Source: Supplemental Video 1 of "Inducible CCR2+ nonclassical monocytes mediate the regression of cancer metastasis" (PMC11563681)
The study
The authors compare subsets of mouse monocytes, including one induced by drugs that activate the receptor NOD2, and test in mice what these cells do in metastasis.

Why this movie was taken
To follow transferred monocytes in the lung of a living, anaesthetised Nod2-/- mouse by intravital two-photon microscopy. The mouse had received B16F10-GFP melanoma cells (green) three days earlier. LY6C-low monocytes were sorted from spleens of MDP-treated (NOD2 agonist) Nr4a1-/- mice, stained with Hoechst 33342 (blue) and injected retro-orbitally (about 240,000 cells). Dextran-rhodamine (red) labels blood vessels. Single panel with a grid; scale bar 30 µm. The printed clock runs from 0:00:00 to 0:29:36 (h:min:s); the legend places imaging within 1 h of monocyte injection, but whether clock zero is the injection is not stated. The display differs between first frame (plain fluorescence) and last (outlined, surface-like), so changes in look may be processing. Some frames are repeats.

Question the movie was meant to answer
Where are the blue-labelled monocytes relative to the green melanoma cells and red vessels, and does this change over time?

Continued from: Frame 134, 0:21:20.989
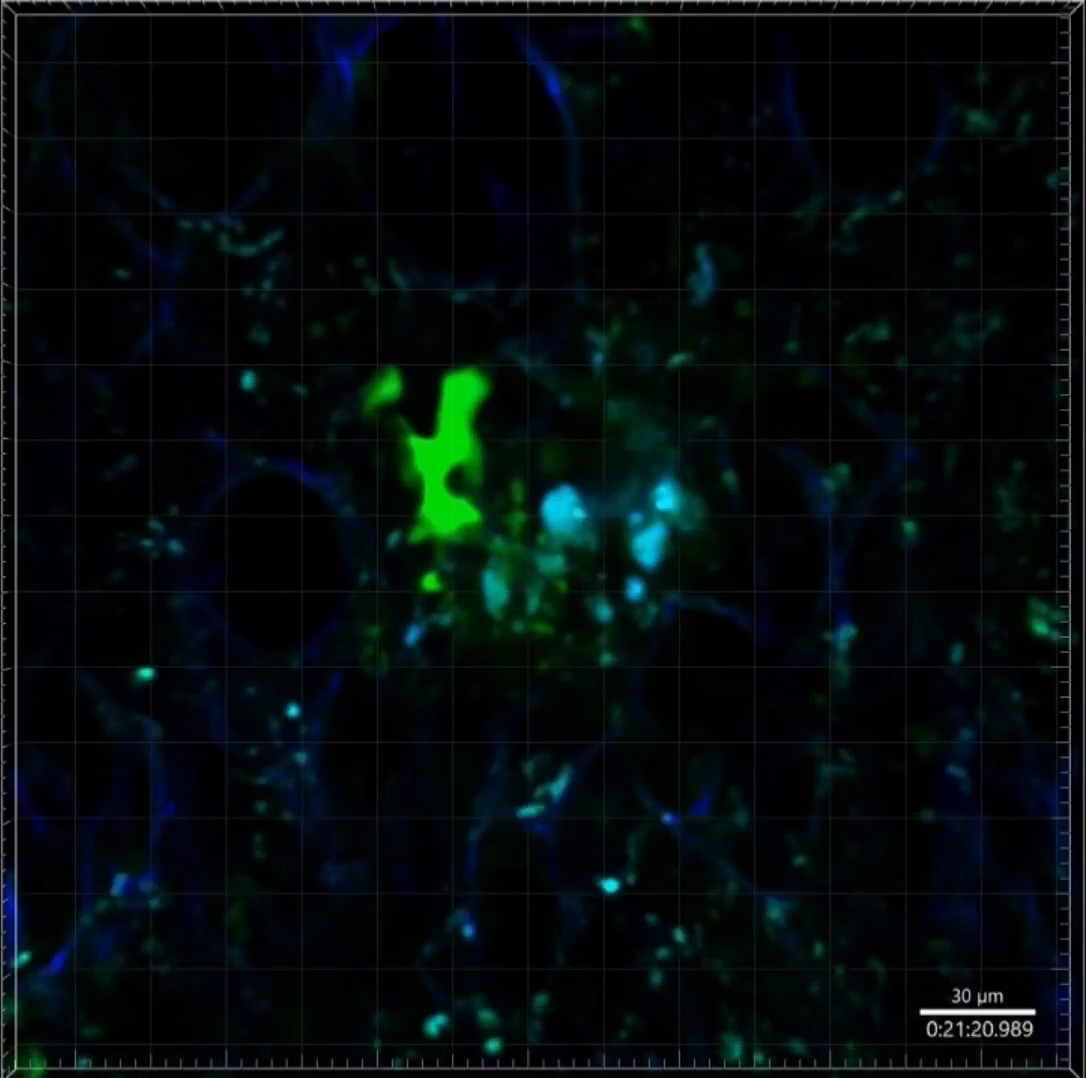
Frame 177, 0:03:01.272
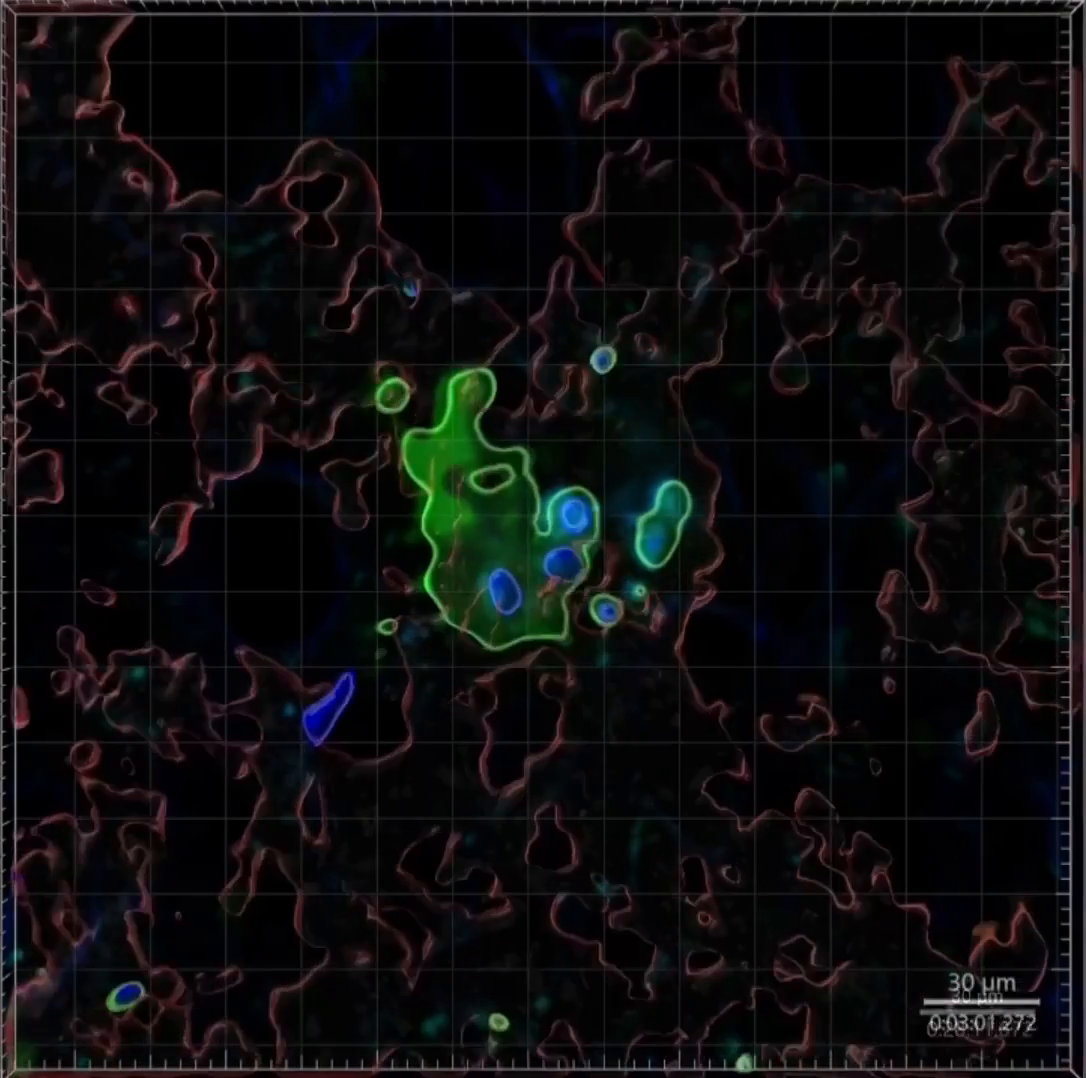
Up to about 25:46, where the plain view begins to fade, the melanoma and the candidate monocytes beside it hold their places. The GFP-bright mass keeps its notch, and the large and flank bodies remain separate and much brighter than at the start: Hoechst-channel signal in the raw view has risen about fourfold in the large body and sixfold in the flank, compared with about threefold in the surrounding lung. Pinpoints between the large and flank bodies flare from about 23:10 and are gone by 23:46, and another pair flares above them at 25:10. A replayed, surface-rendered view then fades in, with its clock back near three minutes, so the apparent regrowth of the tumour's lower part is not a late event.

Dextran surfaces now show the lung as a ragged vascular network around the colony, with few traces across the tumour itself, so its earlier absence was probably a display choice. The melanoma outline, about 70 µm long, encloses or overlaps three Hoechst surfaces roughly 8–12 µm across, including the elongated body and part of the large body. Nucleus-like sizes are compatible with monocytes, but thresholding could create these from mixed signal, and overlap does not prove infiltration or engulfment. The long, GFP-free Hoechst surface below the tumour is the septal strand seen from the first frame, so it is probably matrix rather than a labelled cell.

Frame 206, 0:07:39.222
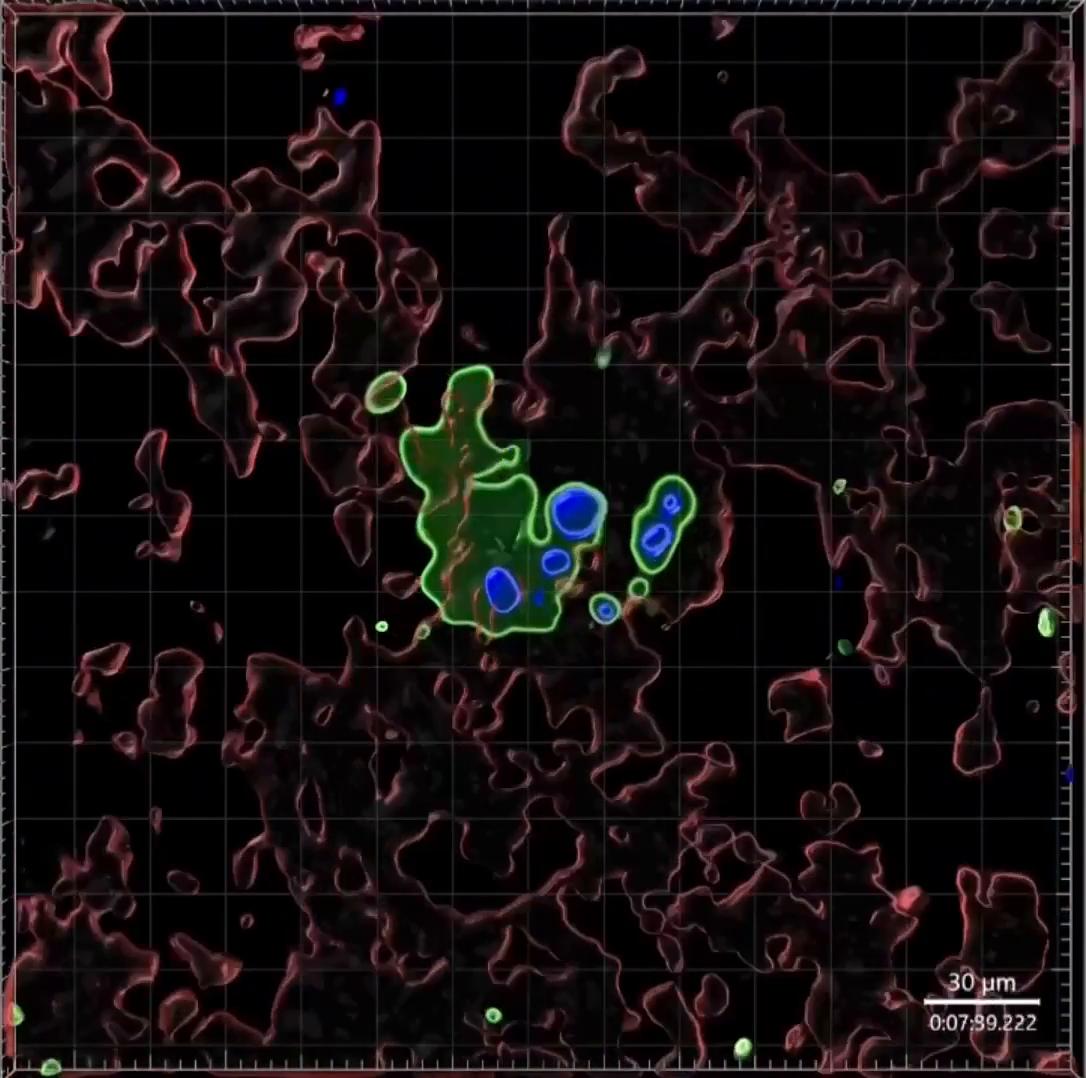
The melanoma and its companion cells remain a settled group over this replayed stretch, with no Hoechst-labelled cell travelling in from the surrounding lung. Three Hoechst surfaces keep their places within or against the tumour outline. The one in the large body widens from about 8 to 13 µm in place, and the flank body gains one or two surfaces that merge and split. With no cell arriving, these changes probably reflect signal crossing the rendering threshold rather than recruitment or division.

A Hoechst-bright body about 150 µm away stays nearly still for at least three minutes, then is gone by 6:50. That fits a monocyte lodging and detaching, or a shift in depth; none is seen heading for the tumour.

Dextran outlines reshape between frames, too fast for vessel remodelling. Traces along the tumour suggest a capillary beside or overlapping it. The tumour outline barely recedes, so the earlier loss of GFP in its lower part was dimming, not clear cell loss.

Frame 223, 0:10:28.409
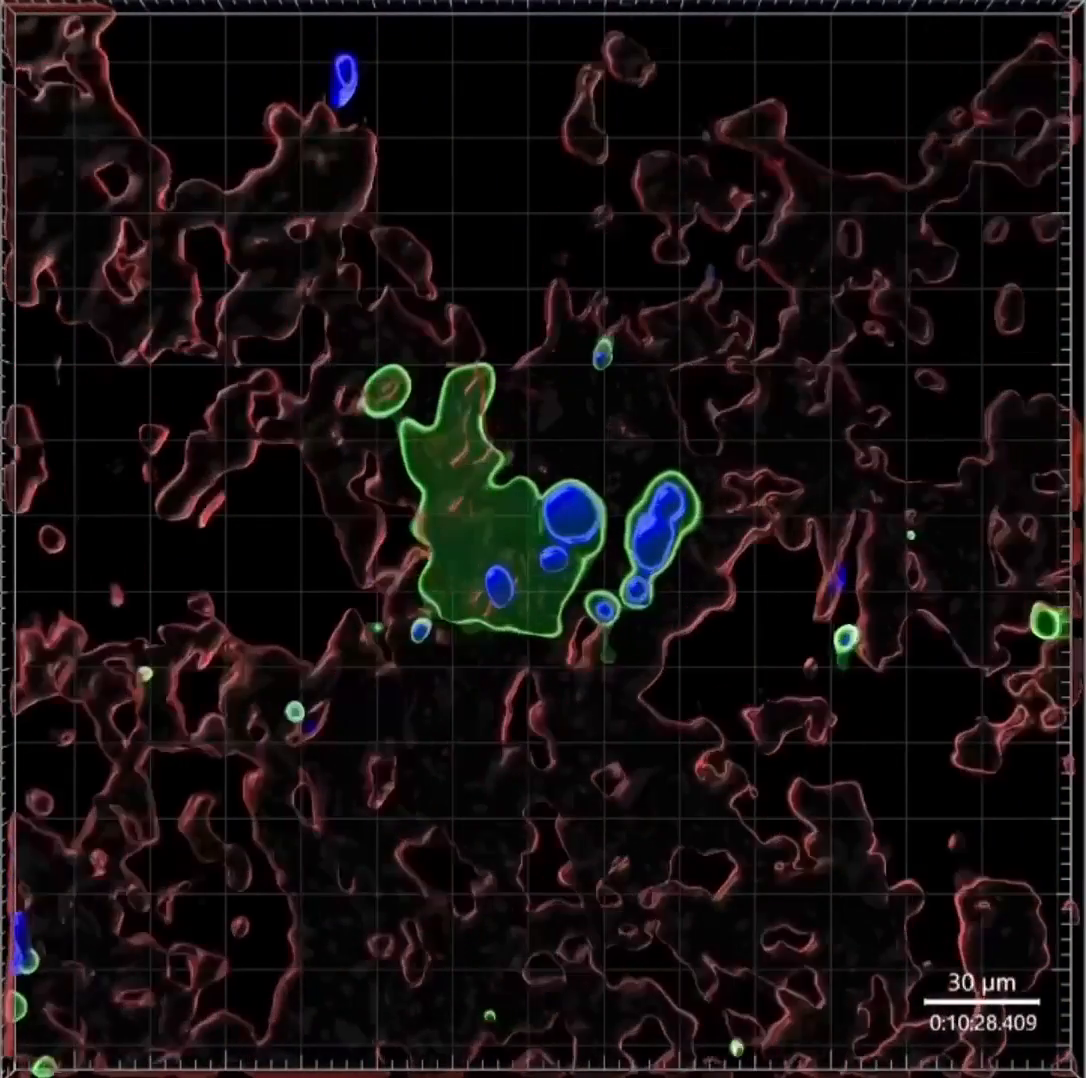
The cells around the melanoma still keep their places, and no labelled cell travels in. Two Hoechst surfaces in the flank body join by about 9:28, and a third below connects to them, making a lobed chain about 30 µm long. That is too large for one monocyte nucleus, so it is more likely neighbouring cells or mixed signal crossing the threshold than fusion or division.

Between 9:52 and 10:28 the notch between the melanoma and the large body fills with GFP. At the same time, several small GFP bodies, including one about 55 µm beyond the flank, gain Hoechst surfaces. A shared shift in depth or signal level explains this better than tumour spreading or simultaneous monocyte contact, and the double signal does not demonstrate engulfment.

A Hoechst surface up to about 15 µm long, about 80 µm from the tumour, grows from a speck by 8:03 and stays put. It lies on a thick septal strand that was GFP-poor in the plain view, so it is probably matrix signal crossing the threshold rather than a monocyte lodged in the neighbouring vessels.

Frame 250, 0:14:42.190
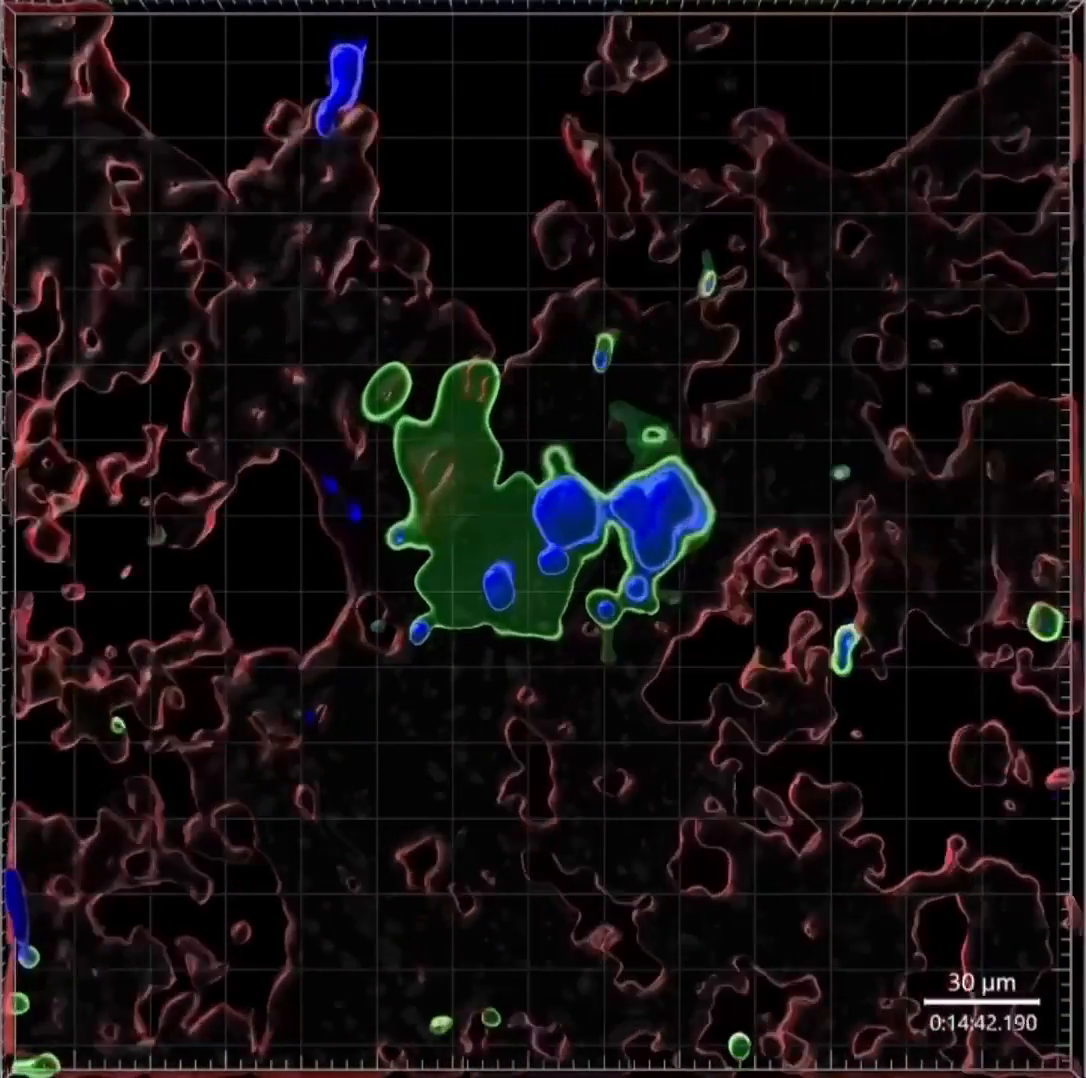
The candidate monocytes and melanoma cells stay a settled group until about 13:53, and then their signals join within the next 50 seconds. The flank body's Hoechst surface widens from roughly 13 to 24 µm, and its GFP outline closes a gap of about 6 µm to meet the tumour beside the large body. No cell is seen arriving. A Hoechst mass that size is too big for one monocyte nucleus, and GFP expands with it while specks appear on the tumour's opposite side. A depth shift or brightening mixed signal therefore explains this better than sudden clustering, though nearby cells could have entered the plane.

About 55 µm beyond the flank, a small GFP body gains a larger Hoechst surface by 11:53 and stays near the dextran network, so it is probably lodged or resident in the alveolar wall.

The Hoechst surface on the septal strand far above the tumour extends to about 24 µm, with one end near the dextran network. Its length and lack of GFP-channel signal fit a matrix fibre much better than a monocyte.

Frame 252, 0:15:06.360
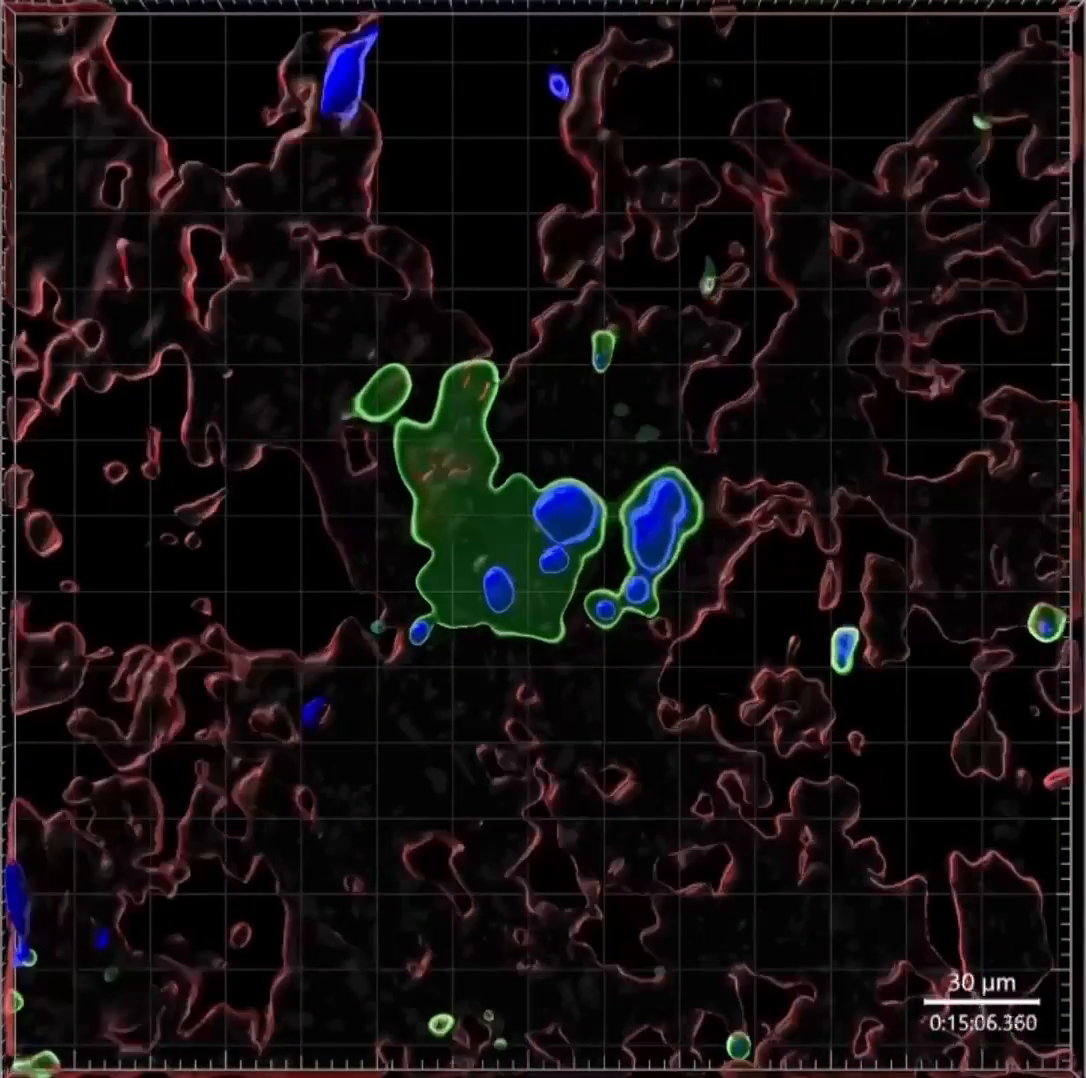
The flank cells and the melanoma separate again, so their joining was not lasting contact. Nothing visibly changes by 14:54. Within the next 12 seconds the flank body's Hoechst surface narrows from about 24 to 15 µm and the GFP bridge gives way to a gap of roughly 5 µm. GFP specks on the tumour's opposite side vanish in the same step, which strengthens the depth-shift or threshold reading over cells retracting. The large body and the other Hoechst surfaces within the tumour outline stay put, and the tumour keeps its GFP.

The small double-labelled body beyond the flank also holds its place while dextran traces beside it withdraw by a few micrometres, so its contact with the vessel network is uncertain.

Elsewhere, a Hoechst surface about 6–8 µm across appears beside dextran, roughly 75 µm from the tumour, and a speck about 35 µm from the tumour enlarges in place. Both lack GFP-channel signal and lie on septal strands seen in the plain view, so they are probably matrix rather than lodged monocytes.

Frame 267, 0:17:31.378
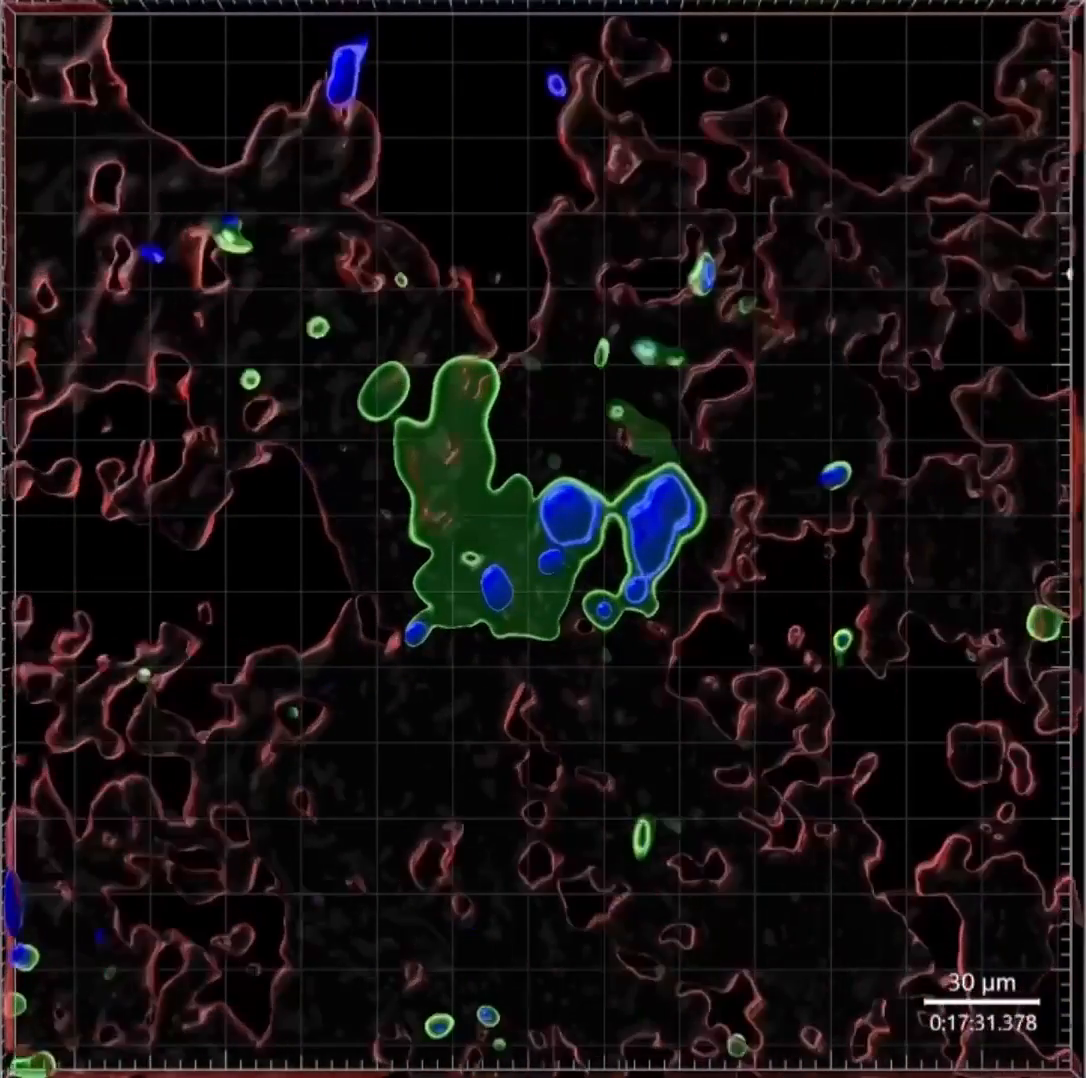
The flank cells and the melanoma stay in place, and their signals meet again without any labelled cell travelling in. They are still apart at 16:43. By 17:07 GFP and Hoechst surfaces bridge the large body and the flank body, and by 17:31 the Hoechst surfaces are separate again and only a thin GFP bridge remains. This second reversible joining fits small shifts in depth or threshold crossing better than repeated cell contact.

About 55 µm beyond the flank, the small double-labelled body gradually shrinks and loses its Hoechst surface while keeping its place. That weakens the case for a steadily labelled monocyte there, although its nucleus may have left the plane. Other small bodies, about 35 µm from the flank and near the dextran network, show GFP first and Hoechst later at the same spot, so mixed signal or autofluorescence remains likely.

A Hoechst cluster far below the tumour lasts under a minute, consistent with blood-borne cells pausing or with a depth change. The tumour keeps its GFP outline, with no sign of killing.

